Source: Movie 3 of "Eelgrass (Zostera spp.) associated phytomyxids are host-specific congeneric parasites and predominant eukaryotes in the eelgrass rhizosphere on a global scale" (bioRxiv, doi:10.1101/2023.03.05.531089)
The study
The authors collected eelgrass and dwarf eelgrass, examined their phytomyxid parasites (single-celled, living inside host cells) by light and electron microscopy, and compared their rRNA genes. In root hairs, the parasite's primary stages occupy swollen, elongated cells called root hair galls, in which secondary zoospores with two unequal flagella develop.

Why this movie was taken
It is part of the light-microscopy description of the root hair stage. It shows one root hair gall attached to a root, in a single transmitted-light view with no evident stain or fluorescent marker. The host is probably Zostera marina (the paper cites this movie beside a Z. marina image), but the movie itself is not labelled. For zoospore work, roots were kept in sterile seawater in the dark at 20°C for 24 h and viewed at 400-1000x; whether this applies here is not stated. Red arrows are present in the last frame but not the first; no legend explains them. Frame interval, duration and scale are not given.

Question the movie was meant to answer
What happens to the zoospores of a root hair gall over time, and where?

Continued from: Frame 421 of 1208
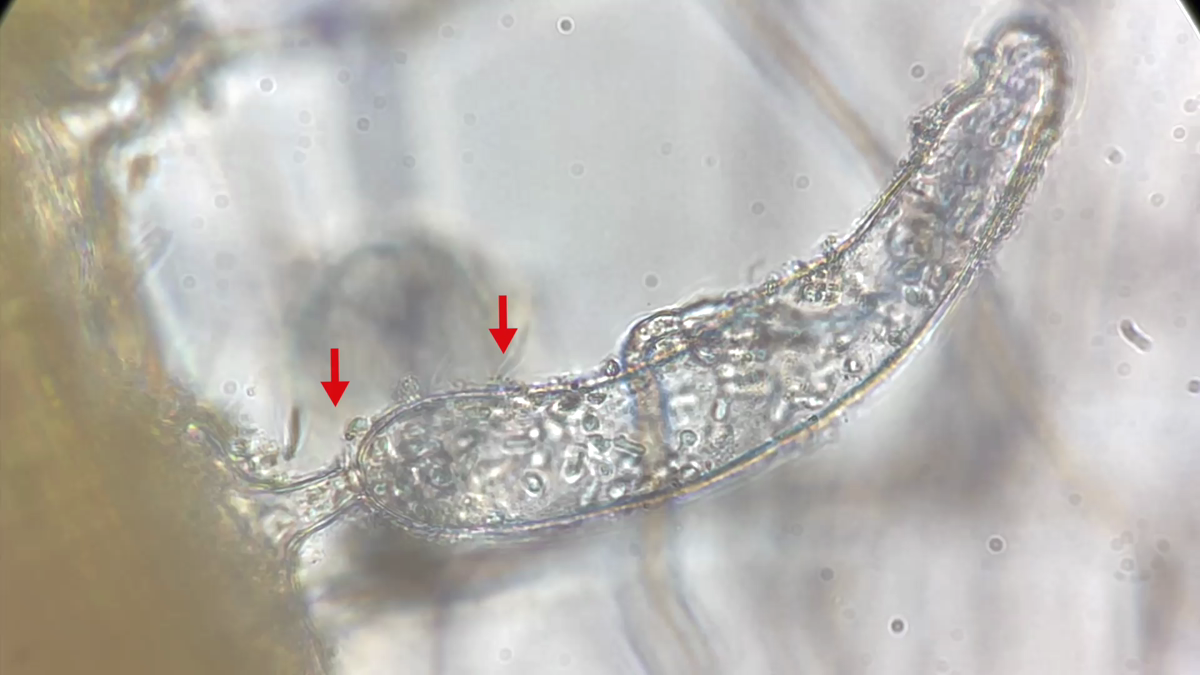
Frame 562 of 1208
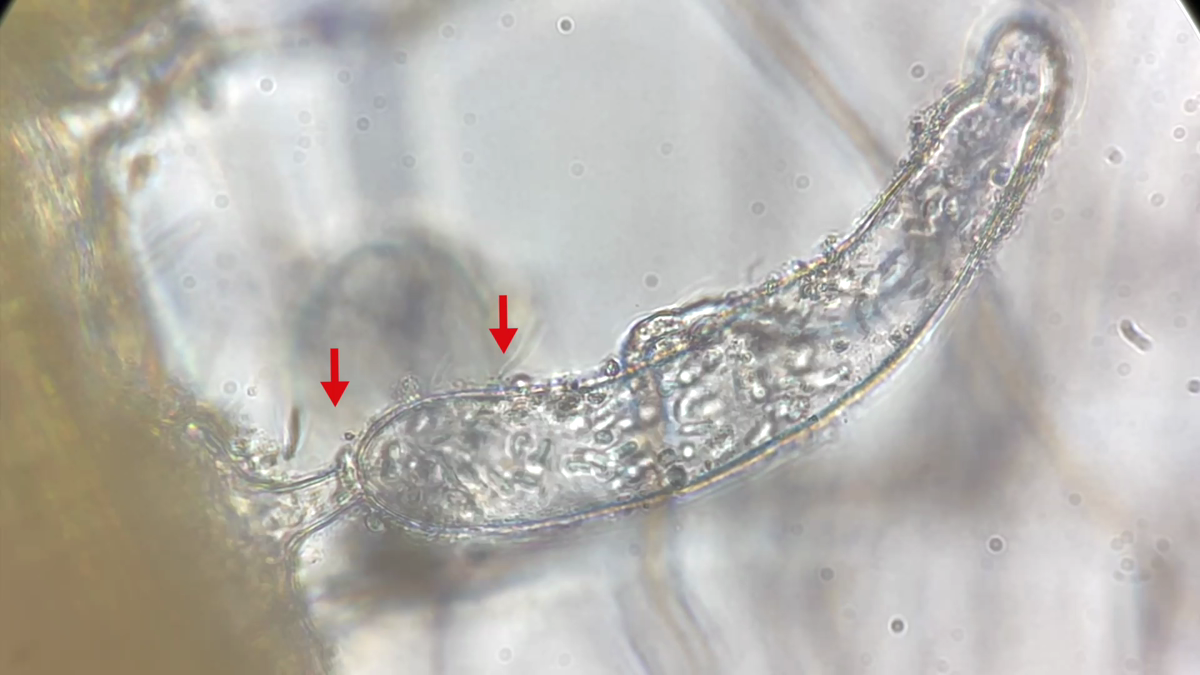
One zoospore swims free of the neck end, and the next cell is caught in the act of crossing the flank wall. The oval at the neck breaks loose at about frame 445, circles within a few cell lengths of the corner, touching the wall several times, and is gone by frame 490. Another bright body then starts to fill the same corner.

Beside the flank arrow, a bright body rests against the inner face of the wall from about frame 499. By frames 511-520 a narrow bright neck runs from it through the wall to a faint cap outside, giving the cell a dumbbell shape. The cap then grows into a rounded body while the inner part shrinks. That is direct evidence for outward passage through a pore narrower than the cell, and an epibiont settling on the wall would not explain it.

On the opposite wall near the neck end, another body swells from about frame 487 and comes off around frames 550-560.

Inside, most zoospores keep changing position. One dark, round body lingers beside the mid-gall band while neighbours move, perhaps a zoospore pausing. Fluid opens between bodies in the distal arm, as it has before.

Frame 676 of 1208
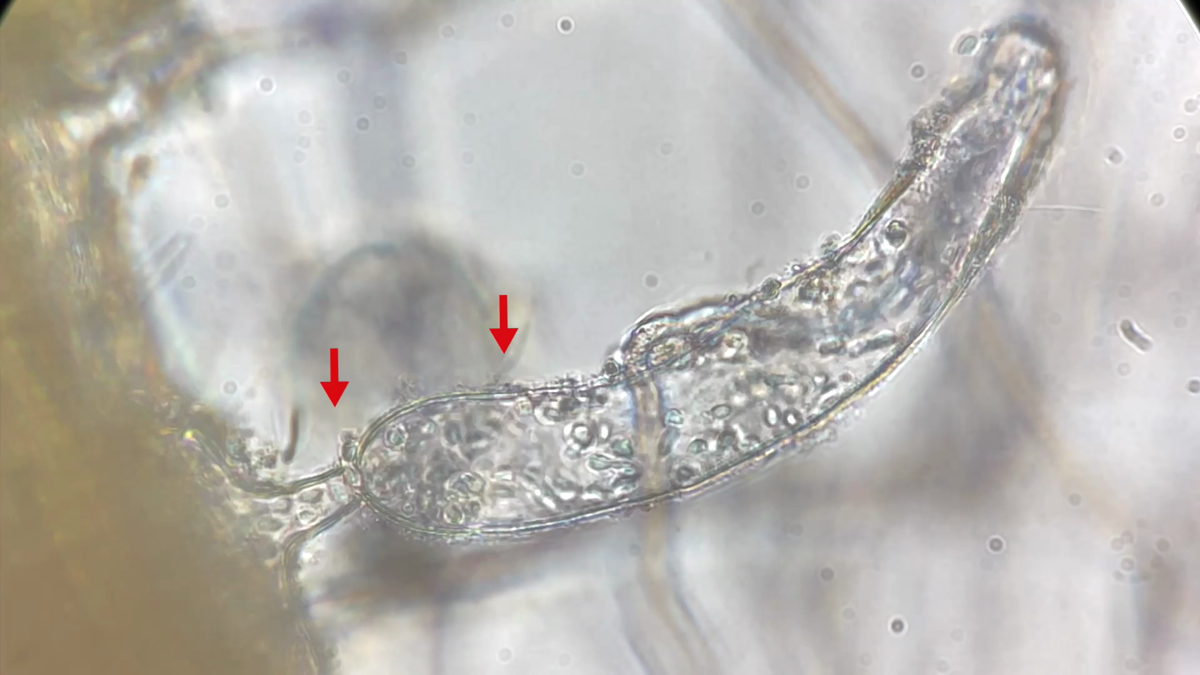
The flank and the neck each release another zoospore. The rounded cell beside the flank arrow stays held until about frame 607, then turns, slides a short way along the wall and is gone by frame 619. A bright refractile body appears in open water off that flank directly afterwards, probably the same cell swimming away. At the neck corner, a cell that has been rising out of the neck end pinches off at about frame 625, sits free beside the wall for a few frames and leaves by frame 634. A further cell starts to fill the corner behind it.

By the end the focus has shifted to another depth, so an oval outside the distal tip and other newly sharp bodies are not evidence of new exits. The new plane does show several rounded bodies within the neck and one lodged at its gall-ward end, in line with the cell held outside, so zoospores probably occupy the neck as well. The shift also sharpens the mid-gall band together with its continuation beyond the wall, supporting a strand behind the gall.

Inside, zoospores still change places at every step, and the gall remains wide and well filled.

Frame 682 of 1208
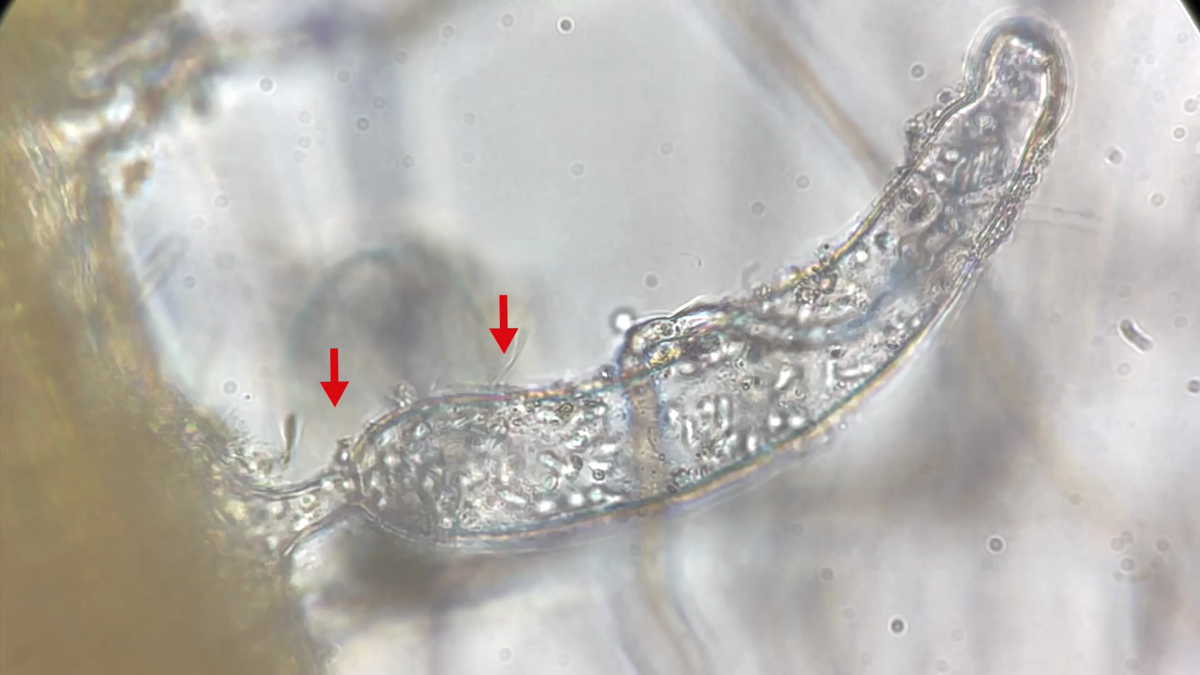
The zoospores swim on inside a gall that stays full, and no cell completes an exit in this brief interval. Because the focus moves to another depth, the main gain is a view of a different layer. Separate, rounded to elongated bodies are as plentiful there as before, from the neck end into the distal arm, so the brood probably fills the depth of the gall. This also suggests that the distal arm's earlier swings between haze and distinct bodies were partly focal.

At the neck corner, one zoospore-sized cell stays held outside the wall while another body lies on the outer face of the neck nearby. The bright sphere on the flank lobe is not at quite the same point from one view to the next, more than the slight shift of the gall itself, so it is probably a motile cell moving over the lobe rather than an attached epibiont. Fine filaments beside the flank arrow come into view, probably microbial growth on the wall rather than flagella.

The oblique strand now appears as a continuous curved structure reaching from near the lobe toward the distal arm. That favours a membrane remnant or fold over blurred zoospores.

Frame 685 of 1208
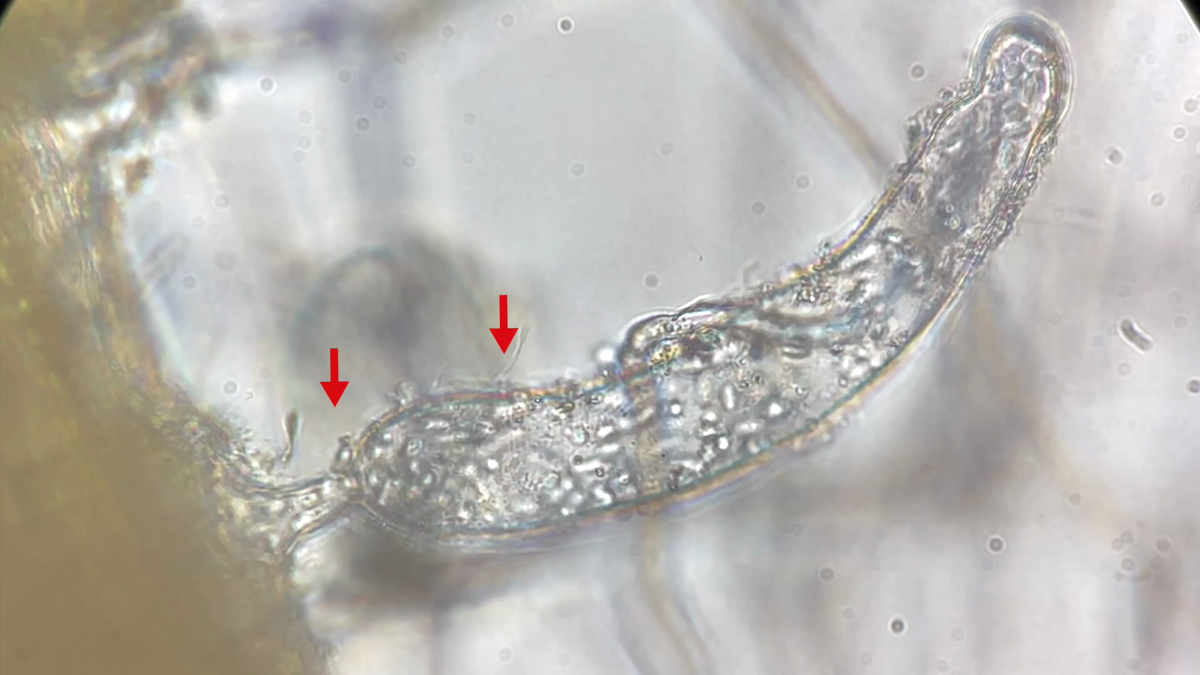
The zoospores swim on in a full gall, and within these few frames almost none can be matched from one view to the next. In the distal arm, a large ring-like body and the row of elongated ones give way to a hazy patch and different ovals, while the wall and granular cluster stay fixed. The oblique strand keeps its course while bodies change on both sides, further supporting a membrane remnant or fold.

The contrast with the exits is striking: cells that cross their own length between views when swimming freely inside spend many frames at the wall when leaving. The cell held outside the neck corner shows this again, since it stays in place while everything inside moves. The flank exit is empty.

The bright sphere has left its spot on the flank lobe, and a similar, blurrier body now lies against the wall just basal to the lobe. It is probably the same motile cell moving along the surface, perhaps a released zoospore, though two separate bodies are possible.

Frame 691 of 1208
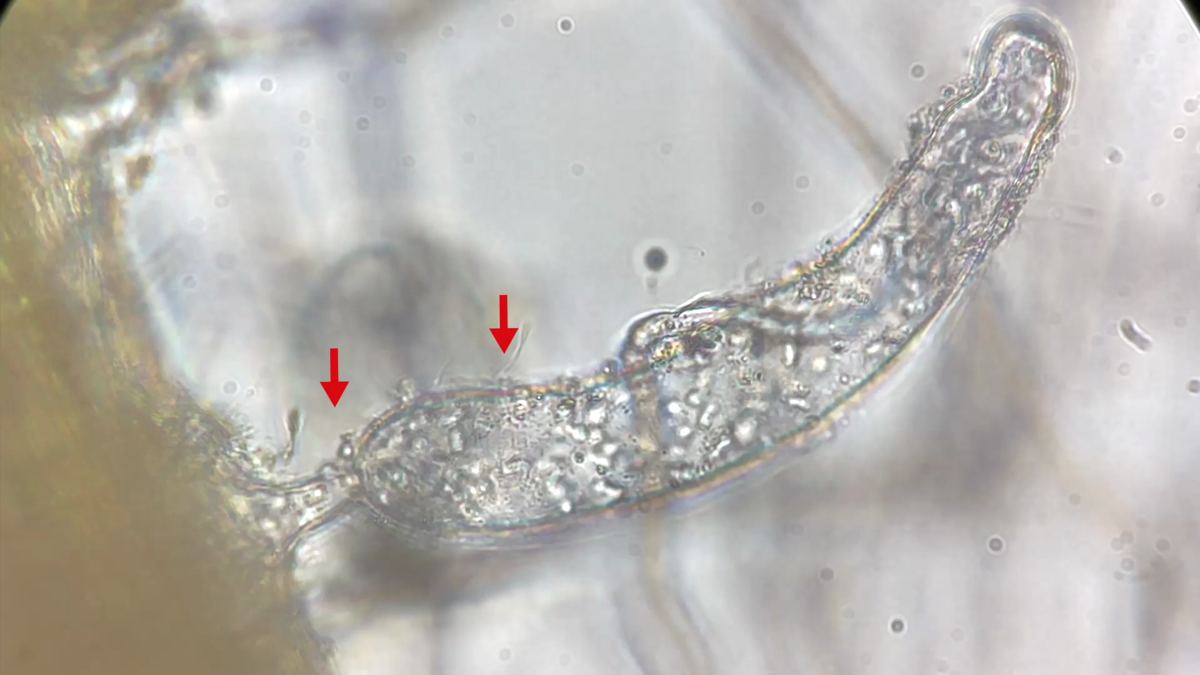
A motile cell, possibly a released zoospore, swims out from the gall's flank while the brood inside keeps churning. The sphere that lay just basal to the flank lobe shows next on the lobe's outer face and then in open water beyond it, now dark and defocused. These positions make a smooth path outward, and small particles nearby stay put, so this is probably one cell swimming off and changing depth rather than drifting. It moved along the wall before leaving, so this departure need not follow a fresh exit, and another protist remains possible.

At the neck corner, the cell held outside the wall stays where it was. A second bright body appears briefly just beyond it and moves off, a free cell passing close to the exit.

Inside, distinct bodies replace haze in the distal arm and zoospores reshuffle around the fixed granular clusters. The gall stays wide and looks full, so losing single cells leaves no visible deficit.

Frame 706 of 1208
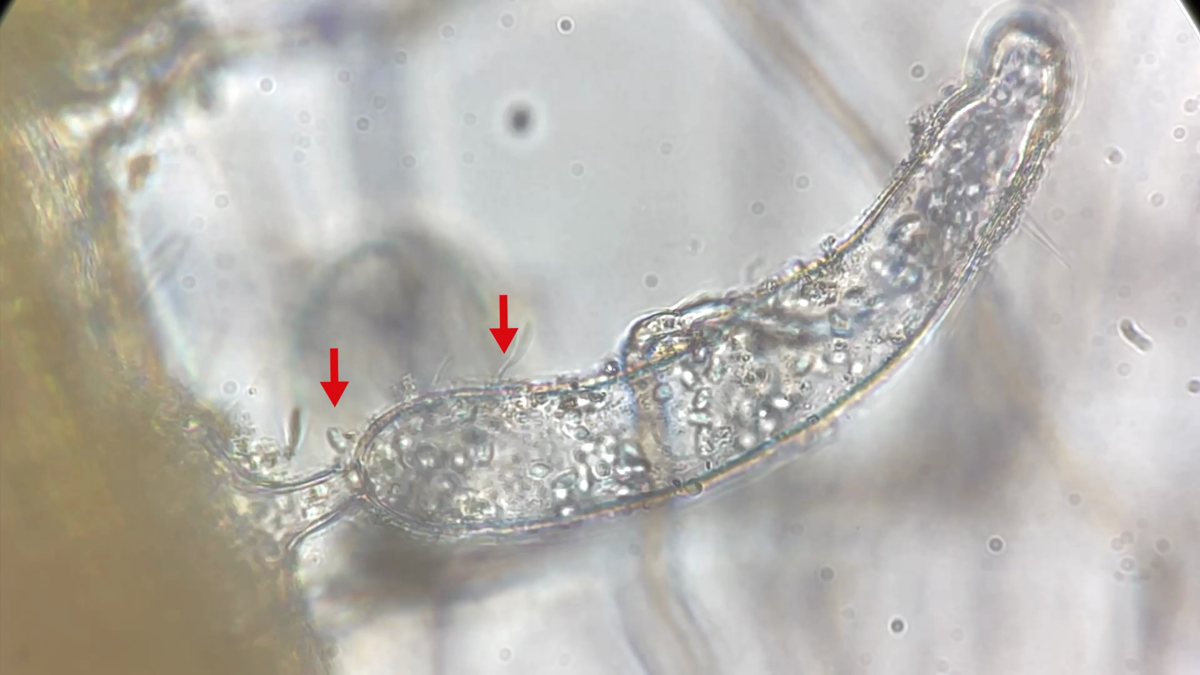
A zoospore breaks free beside the neck arrow. The cell held outside the corner is round at first, lengthens into an upright rod at about frame 697, swings away from the wall at frame 700, and is then seen just off the wall as a round and finally a clear oval body near the speck. Changing shape and orientation while anchored, then lying clear of the wall, fits a cell pulling its last part out of a narrow opening.

Beside the flank arrow the outer wall is still bare, but bright material has gathered against its inner face at the exit, as it did before earlier emergences.

The dark sphere beyond the flank goes outward, comes back almost to the lobe, then heads out again and toward the root. If it is one motile cell looping near the gall, its visits to the wall must not be counted as separate exits.

Inside, elongated and rounded outlines alternate as zoospores turn and swim around the fixed granular clusters. The gall still looks full and keeps its width.

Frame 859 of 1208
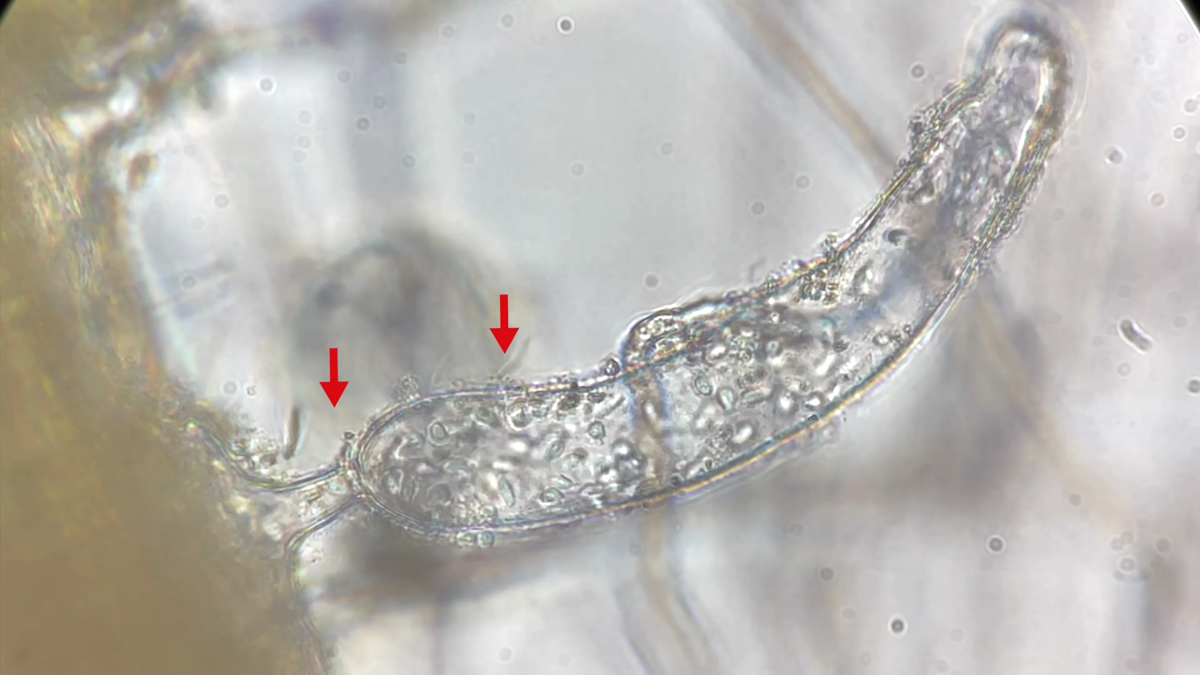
Zoospores now leave, or work their way out, at three separate places. At the neck, the freed oval swims off by about frame 715. From about frame 778 another cell fills the corner, creeps up the gall wall and leaves at about frame 853.

Beside the flank arrow, the full sequence repeats: a body against the inner face, a narrow neck through the wall by frames 715-727, a growing cap outside while the inner part dwindles, then a full-sized cell that rocks at the wall and leaves between frames 808 and 820. Free cells come up beside it around frames 766 and 781-784 and leave again, so not every body near the exit has just emerged.

On the opposite wall near the neck end, two bodies swell side by side from about frame 775 and are still held there, about zoospore size. They grew in place where earlier bodies had also emerged, so this is probably a third exit and not swimmers exploring the surface.

Inside, zoospores spread through the basal part, while clearer fluid opens beyond the fixed granular cluster, where crowding has varied throughout. The gall keeps its width.

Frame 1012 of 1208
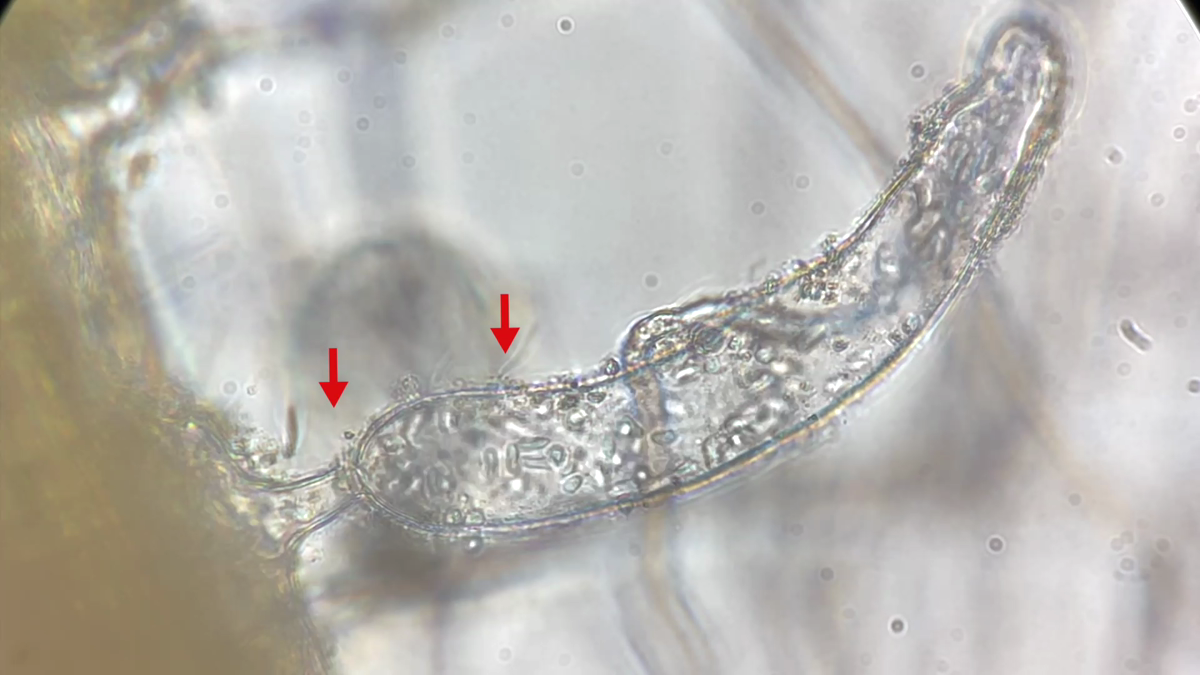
Several zoospores leave from the neck and from the opposite wall while the flank exit stays idle. At the neck corner, a cell rises up the wall, comes free at about frame 916 and circles beside the corner until about frame 940; a smaller body shows at the same place around frame 950 and is off the wall by frame 964.

On the wall opposite the flank arrow, one of the two held bodies pulls away at about frame 907, stays close and swims off around frame 931, and the other follows by about frame 958. A third grows at that point and has now come loose, seen as a bright, defocused body just outside the wall. All three fit repeated use of one opening that carries no arrow.

Inside, the clearer fluid beyond the fixed granular cluster fills again: a few elongated bodies appear there, then a group, and now curved, overlapping outlines crowd the bend into the distal arm. This further supports redistribution. The contorted shapes are probably zoospores overlapping or out of focus, not a return to plasmodium.

Small rounded bodies along the wall opposite the cluster stay put while neighbours change, so they may be stalled zoospores or residue.

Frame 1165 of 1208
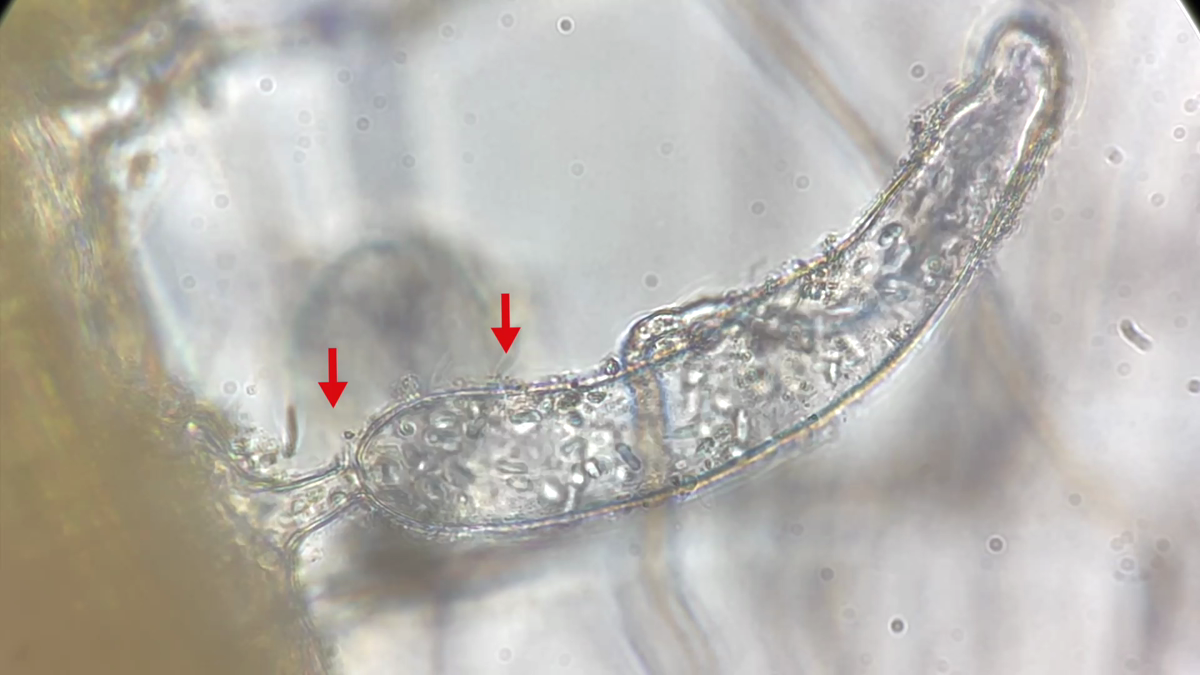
This interval gives the clearest view of a zoospore leaving. Beside the flank arrow, a rounded body settles against the inner face of the wall by about frame 1036. A bright thread crosses the wall by frame 1045, and from about frame 1060 a cap swells outside while the inner body shrinks, a dumbbell with its waist in the wall. By about frame 1090 little is left inside. The cell then twists at the pore, lies flat, lets go after frame 1141 and is gone by frame 1153. A free cell that comes up beside it at frame 1105 leaves again.

The neck corner releases two cells over the same period, the second starting out before the first has left, and both are gone by about frame 1138. On the opposite wall, one cell swims off by about frame 1090 and another around frame 1156. By the end all three places are bare.

A ring-like body shows once outside the distal arm, where no exit has been seen.

Inside, a tangle of curved and oval bodies shifts around the bend beside the fixed granular cluster, loosening and re-forming. Small round bodies near the opposite wall still do not move. The gall remains wide, without bursting.

